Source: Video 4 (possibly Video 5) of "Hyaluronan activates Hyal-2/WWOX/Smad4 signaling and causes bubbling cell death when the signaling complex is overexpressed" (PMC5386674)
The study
The authors treat cultured cells with hyaluronan (HA) and test whether the proteins Hyal-2, WWOX, Smad4 and p53 interact and signal together.

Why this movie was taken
Human prostate DU145 cells were transiently transfected, cultured overnight and given HA (25 μg/ml). Video 4 uses ECFP-Smad4, EGFP-WWOX and DsRed-monomer-dn-p53 (S46G, dominant negative); Video 5 uses ECFP-Smad4, EGFP-Hyal-2(-sp), a cytosolic form, and DsRed-monomer-WWOX. Colour shows three-protein FRET (FRETc; energy passing from ECFP to EGFP to DsRed), not single proteins. The printed scale, labelled DeltaF/F, runs from black (-1) to pale yellow (64,535). One panel, no bright field; circles are measurement regions. Floating dead cells can give false signal. The clock, read as min:s, runs from about 15 to 1485 min, about 15 min per frame (the legend says 20 min). Scale bar 50 μm.

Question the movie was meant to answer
Does FRET signal among the three tagged proteins change over time after HA, and where?

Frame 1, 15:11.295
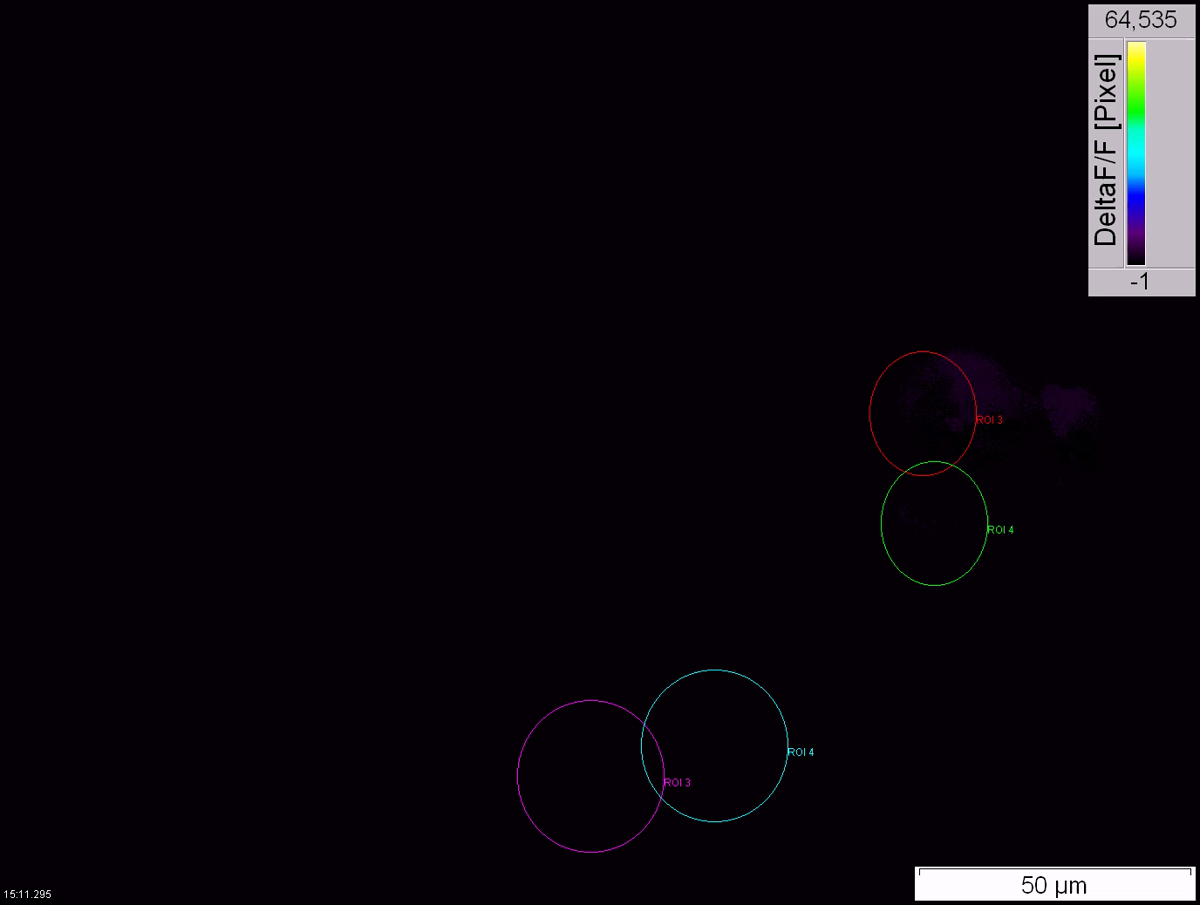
The system is human DU145 prostate cancer cells carrying three tagged proteins: Smad4, WWOX and a dominant-negative p53 (S46G). Smad4 normally joins receptor-activated Smads and enters the nucleus to regulate genes. WWOX is an adaptor whose WW domains bind partner proteins, and p53 controls stress and death genes. In related work, HA acting through membrane Hyal-2 assembled Smad4, WWOX and normal p53, and dominant-negative p53 blocked this (PMC5864757), so the expected result here is little new assembly. Energy passes along the fluorophores only across roughly 10 nm, so signal suggests a shared complex, although crowding of overexpressed proteins can also contribute.

At about 15 min, presumably soon after HA, one cell or small group stands out: a diffuse patch at the edge of one measured region, joined by a narrow neck to a second patch, with traces in the adjoining region. Its low position on the scale does not show that the trio is apart, because ΔF/F ranks each point against its own starting level, and a cell already giving strong FRET would also read low. The other two regions are dark. Without bright field, darkness could mean no cell, an untransfected cell, or separated proteins, and the faint signal cannot be assigned to nucleus or cytoplasm.

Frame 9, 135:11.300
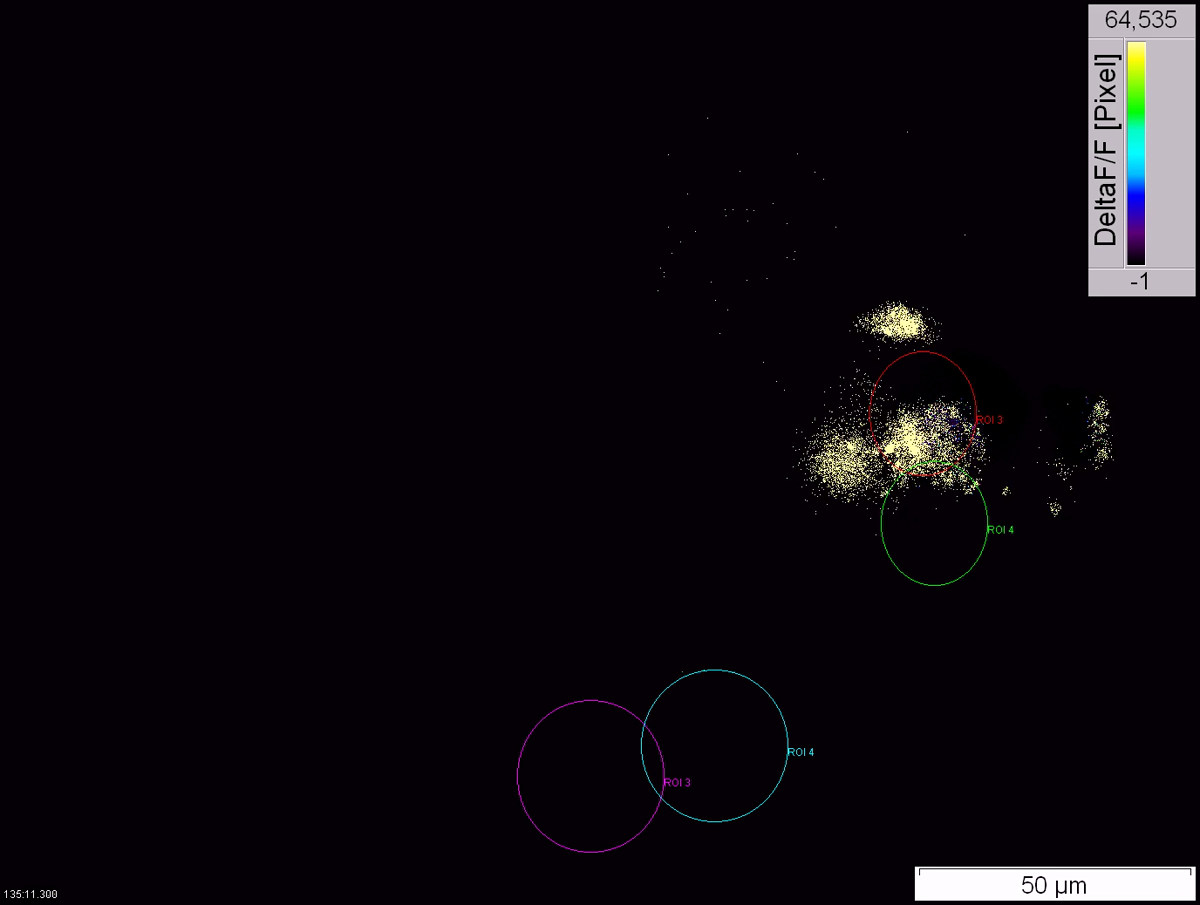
The trio's signal first drops where it began, then seems to jump: by 30 min the outer part of the original patch falls below its starting level and stays there, while weak signal persists on its inner and lower side, and between 45 and 60 min that side leaps to the top of the scale. It then grows denser toward the neighbouring measured region. Separate compact patches, smaller than a whole rounded cell, appear above it by 120 min and beside it by 135 min.

The leap is a poor clock for Smad4–WWOX–dn-p53 binding. The first three time points appear to supply the baseline: each stays under the same kind of low ceiling, and the Hyal-2 experiment's movie also jumps at its fourth time point. Ground that was dark at the start then saturates with almost any later signal, so no lag for complex assembly can be read.

Loss on one side with gain on the other fits a cell drifting or reshaping off its starting ground, though complexes falling apart in place could also lower the original patch. The late patches could be cell parts, arriving cells or floating dead cells. The two lower regions remain dark, so no field-wide response is visible.

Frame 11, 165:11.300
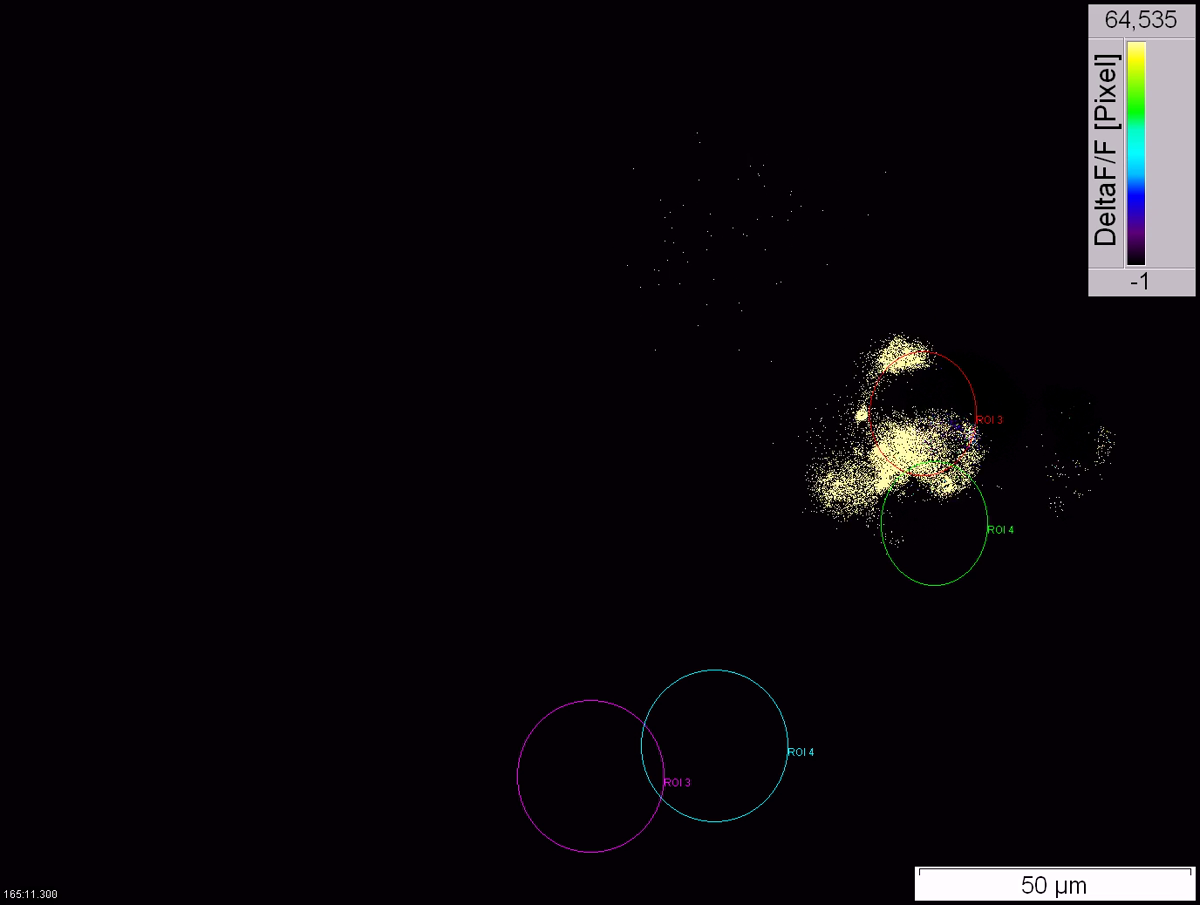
One part of the signalling group is drawing in, and the trio's signal moves with it. The separate patch above the main group advances about 6 µm toward it, mostly in the last 15 min. The patch beside it, already touching the main mass at 135 min, slides about 4 µm in the same direction, which takes it along the group rather than closer to its centre. Shifts of this size are plausible for crawling cells or their protrusions, and translation of whole patches fits moving cells or cell parts better than proteins newly binding in place. Passive drift of loosely attached or dying cells remains possible.

The main mass also becomes denser along its lower side, so added complex formation is not excluded. A compact focus about 2 µm wide appears at the group's flank by 150 min and persists, with a sparse trail linking it to the upper patch by 165 min. It could be a protein cluster, vesicle, overexpression aggregate or bleb. The farther, outlying patch thins, while the two lower measured regions stay dark; the response remains local.

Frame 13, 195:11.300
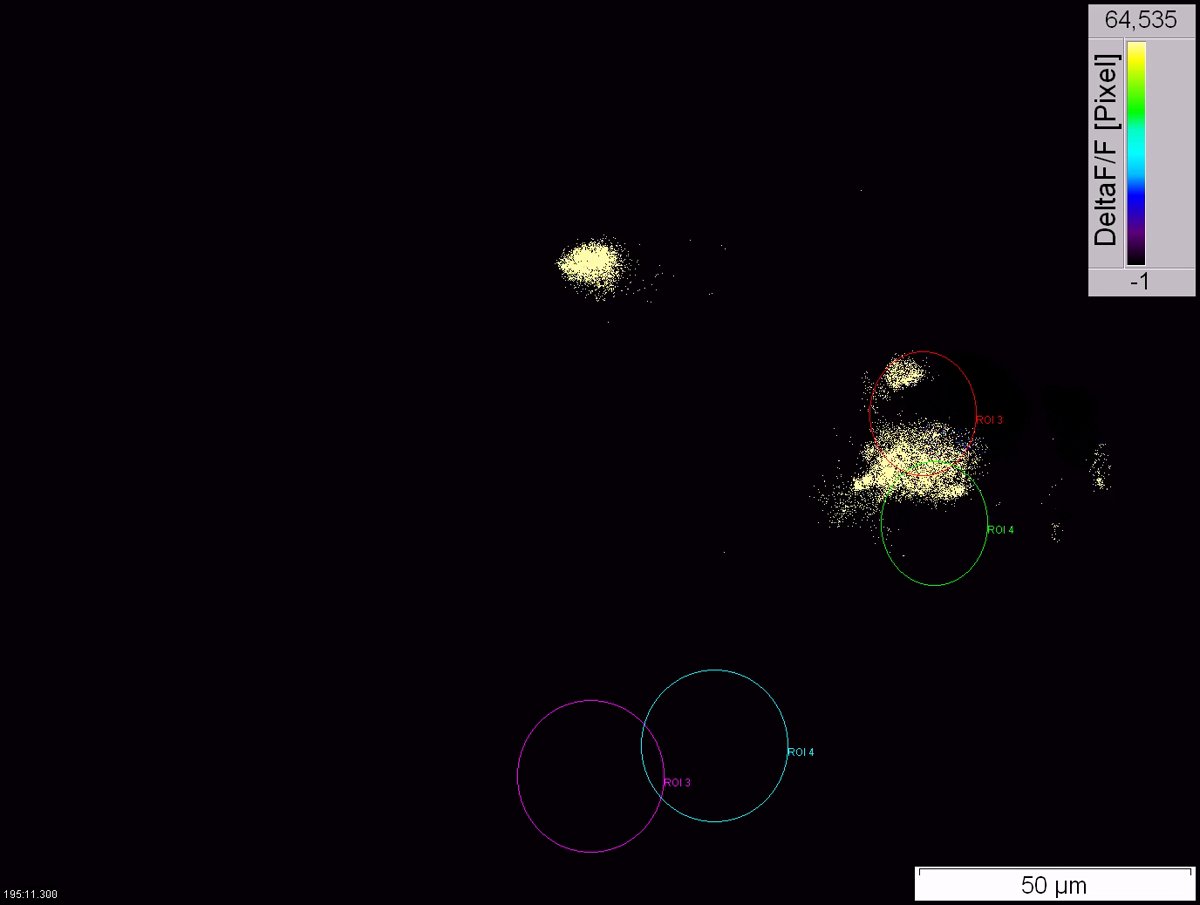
A new signalling body enters the field between 165 and 180 min, more likely a cell arriving than HA assembling complexes there. Sparse specks spread over about 40 µm give way within 15 min to a compact, saturated patch roughly 12 µm across, some 65–70 µm from the main group, which then stays put. That order fits a rounded or detached cell drifting into focus and settling; a resident cell switching on its complexes would not need the scattered precursor, though it cannot be ruled out without bright field.

The original group keeps its proximity signal but redistributes it. The main mass fills in toward and into the neighbouring measured region, while the upper patch creeps about 3–4 µm closer and shrinks. The side patch thins by 180 min, leaving a dense tongue at the group's edge, perhaps a retracting extension or clustered protein. The flank focus fades or shifts, so it was not a stable aggregate fixed in place. The two lower regions remain dark.

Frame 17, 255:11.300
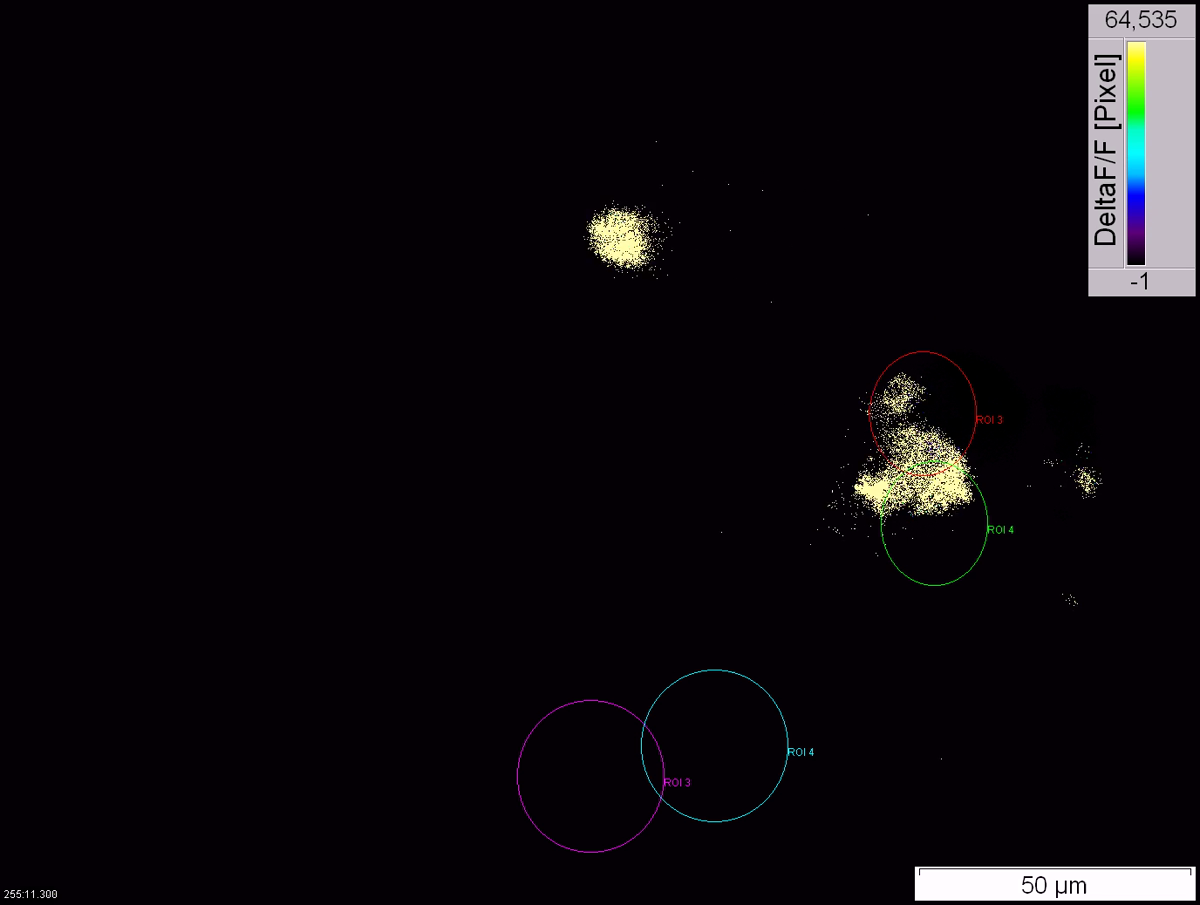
The main cell or group is reshaping its edges while the trio's proximity signal persists. A bead-like focus at its right edge shifts outward by 225 min, then merges into the mass by 255 min. On the opposite flank, the narrow tongue breaks up and a rounded, dense lobe replaces it. Such turnover within 15–30 min fits blebs or ruffling protrusions carrying the tagged proteins better than fixed aggregates, though mobile vesicles remain possible. The mass also advances about 2 µm into the adjoining measured region, so a rise there could be cell material moving in rather than new Smad4–WWOX–dn-p53 binding.

The upper patch thins and shifts some 4 µm toward the mass, mostly after 240 min, probably an extension or neighbour moving in. The isolated body had not settled, as I suggested: it moves about 5 µm and rounds up by 210 min, then drifts slowly, consistent with a loosely attached or rounded cell. The two lower regions remain dark, so there is still no field-wide response to HA.

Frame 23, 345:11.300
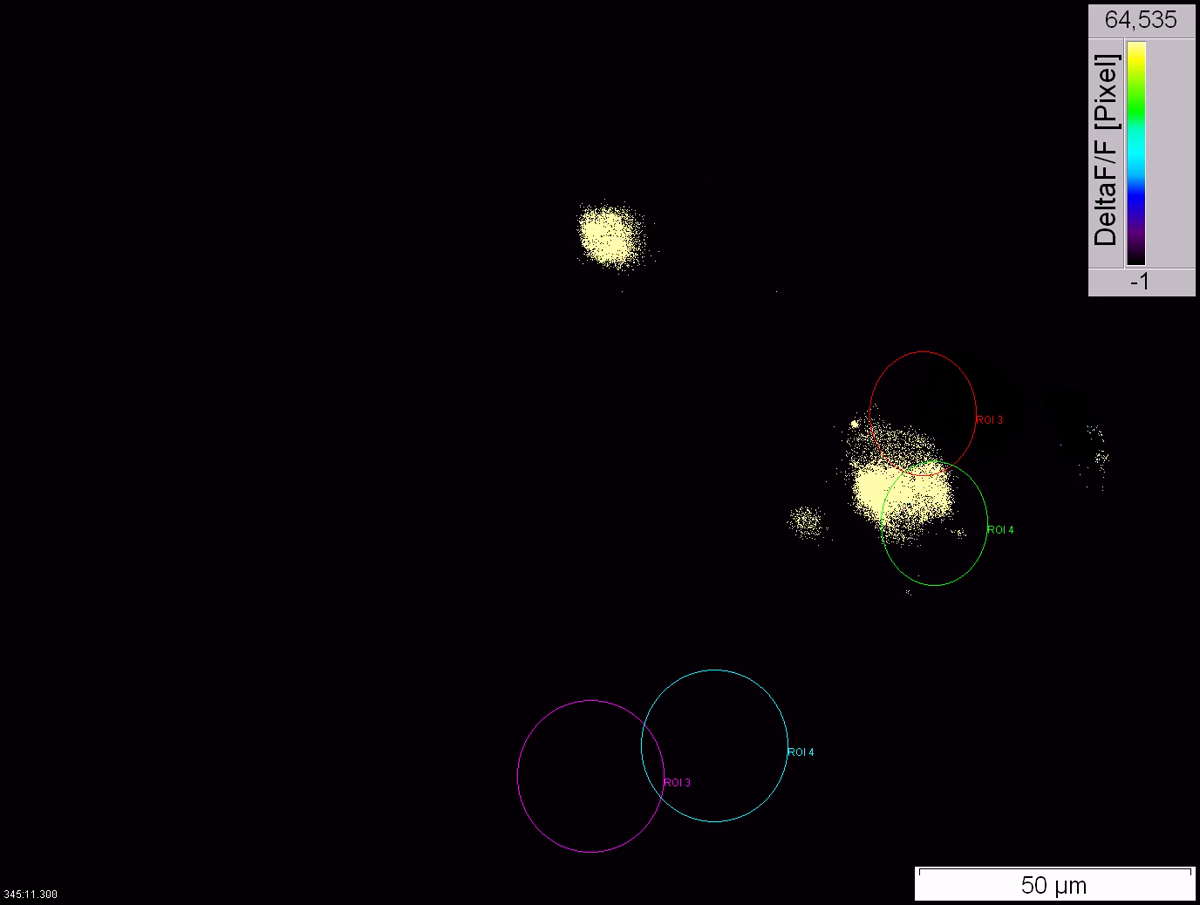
The trio-bearing cell or group is drawing together into one compact body, carrying its proximity signal out of the upper measured region and partly into the lower neighbour. The upper patch joins the main mass by about 270 min, then the bridging arm thins to a sparse cap by 345 min. Meanwhile the flank lobe swells and broadens its contact with the rest, while the opposite edge pulls back 3–4 µm. Because that lobe grew and persisted, it was not the transient bleb I favoured; it may be a cell body or a neighbouring cell.

Contraction or rounding would thicken the cell and concentrate its tagged proteins, so the denser signal need not mean more HA-driven binding. Opposite changes in the two regions could likewise come from movement.

Sparse material beside the group gathers into a 5–6 µm patch by 315–330 min, then loosens slightly, probably an extension or shed fragment. The isolated body stays round and drifts only about 2 µm. The lower regions remain essentially dark.

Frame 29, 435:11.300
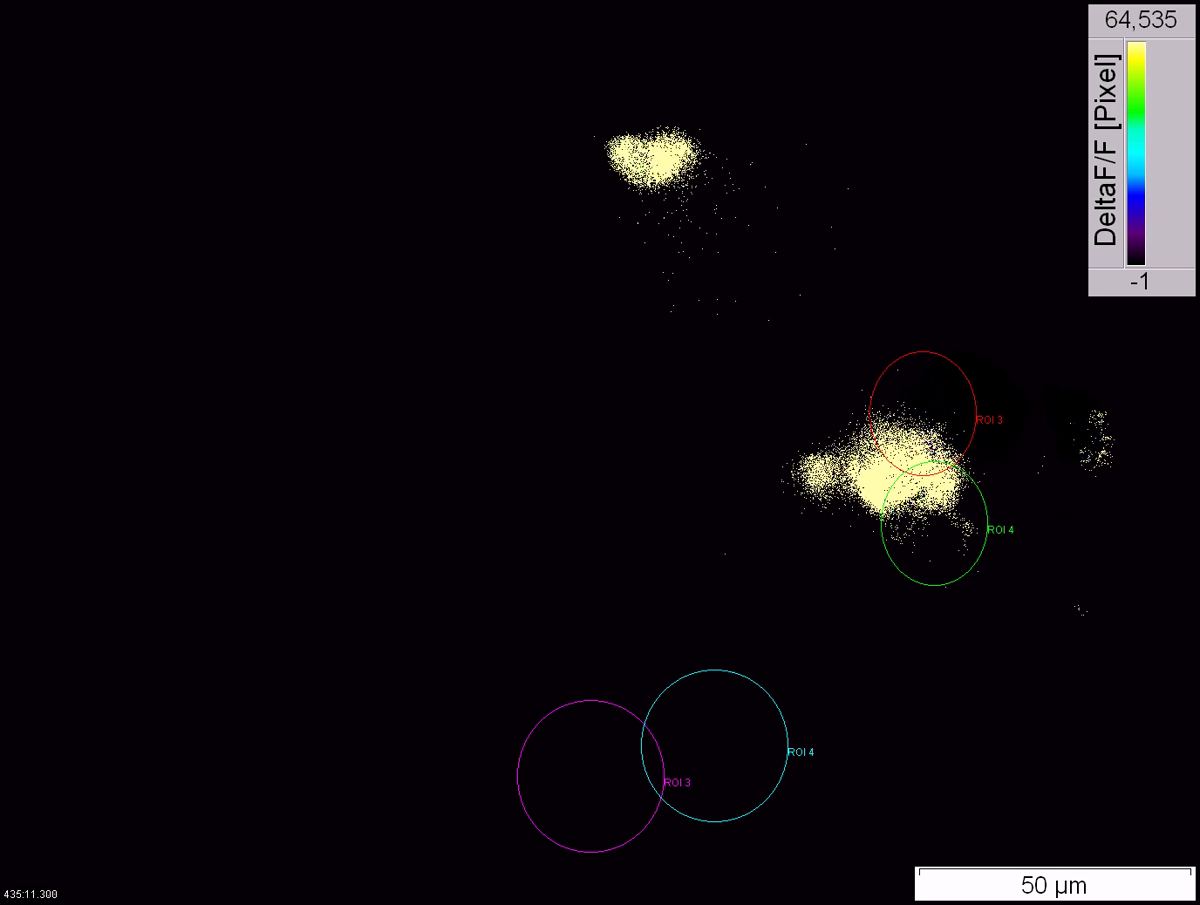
The trio-bearing group opens out again rather than continuing to contract: its dense signal spreads about 6–7 µm back into the upper measured region while its lower edge firms up. The side patch moves roughly 9 µm, mostly by 390 min, then thickens and joins the group by 435 min. It is probably a returning extension or small neighbouring cell, so the earlier withdrawal was reversible. A small gap in the group's right lobe at 360–375 min fills by 390 min, fitting shifting cell contents or overlap. More Smad4–WWOX–dn-p53 binding could add to the rise in the upper region, but movement remains sufficient.

The isolated body barely moves until 420 min, then jumps about 16 µm within 15 min and becomes two-lobed, with scattered specks nearby. Sudden detachment, possibly with blebbing or fragmentation, fits best; division, tumbling or a second cell arriving cannot be excluded. Its signal is therefore weak evidence for an HA response. The lower regions stay dark.

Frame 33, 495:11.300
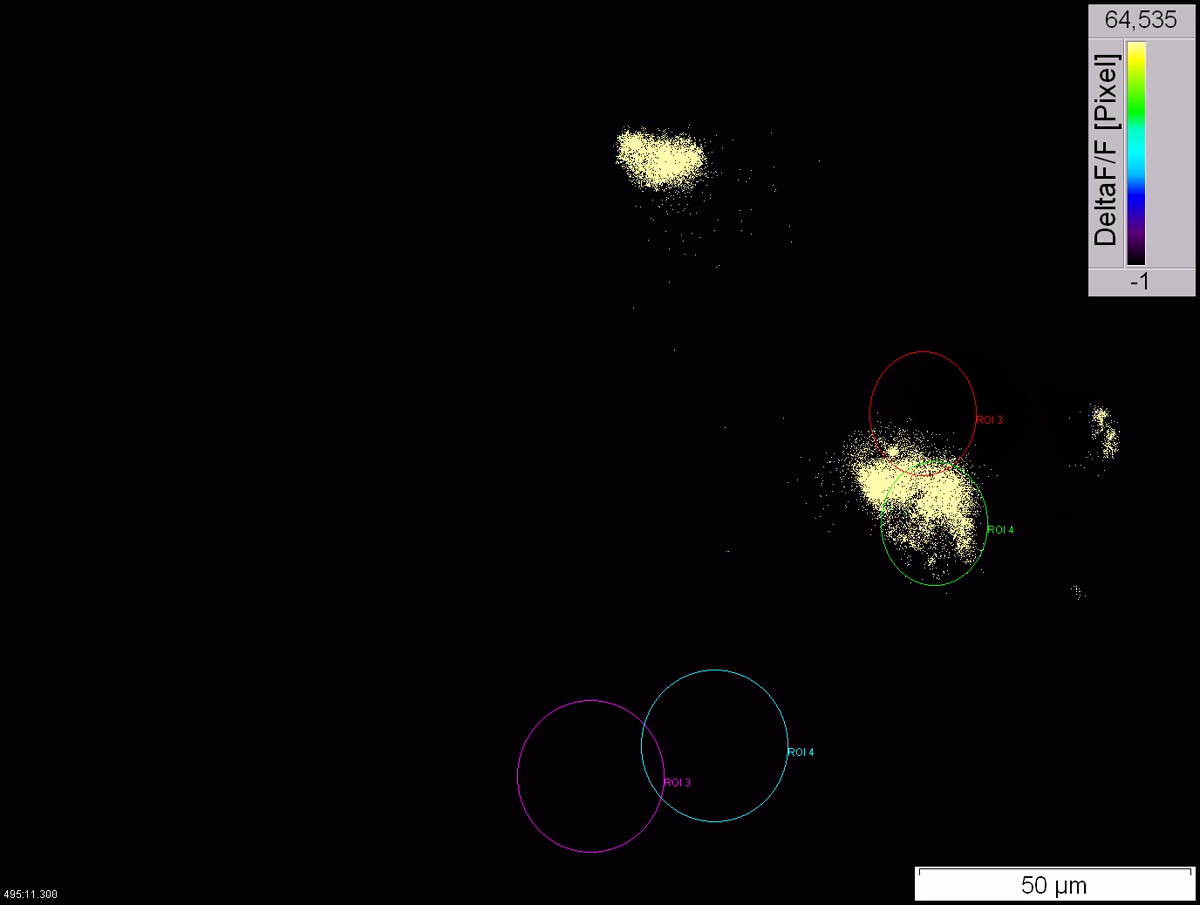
The trio-bearing cell or group is shifting its body into the lower neighbouring measured region, reversing the recent spread into the upper one. The side patch merges and thins by 465 min, leaving only scattered signal by 495 min, as expected if an extension retracts or a small neighbour is absorbed into the group. Meanwhile a lobe pushes into the lower region by 465 min, and a broader second arm fills its far side after 480 min, its dense front advancing about 5 µm in 15 min. Loss behind and gain ahead fit crawling or reshaping, so the lower region's rise is weak evidence for new Smad4–WWOX–dn-p53 binding. Gaps between the arms may be thin cytoplasm or excluded organelles. A compact focus at the trailing edge is new at 495 min.

The isolated body stays two-lobed and drifts only 1–2 µm; its lobes do not separate, which weakens the fragmentation or division readings. Material in the farther, outlying patch condenses into small clumps, possibly a rounding fragment. The other two regions remain dark.

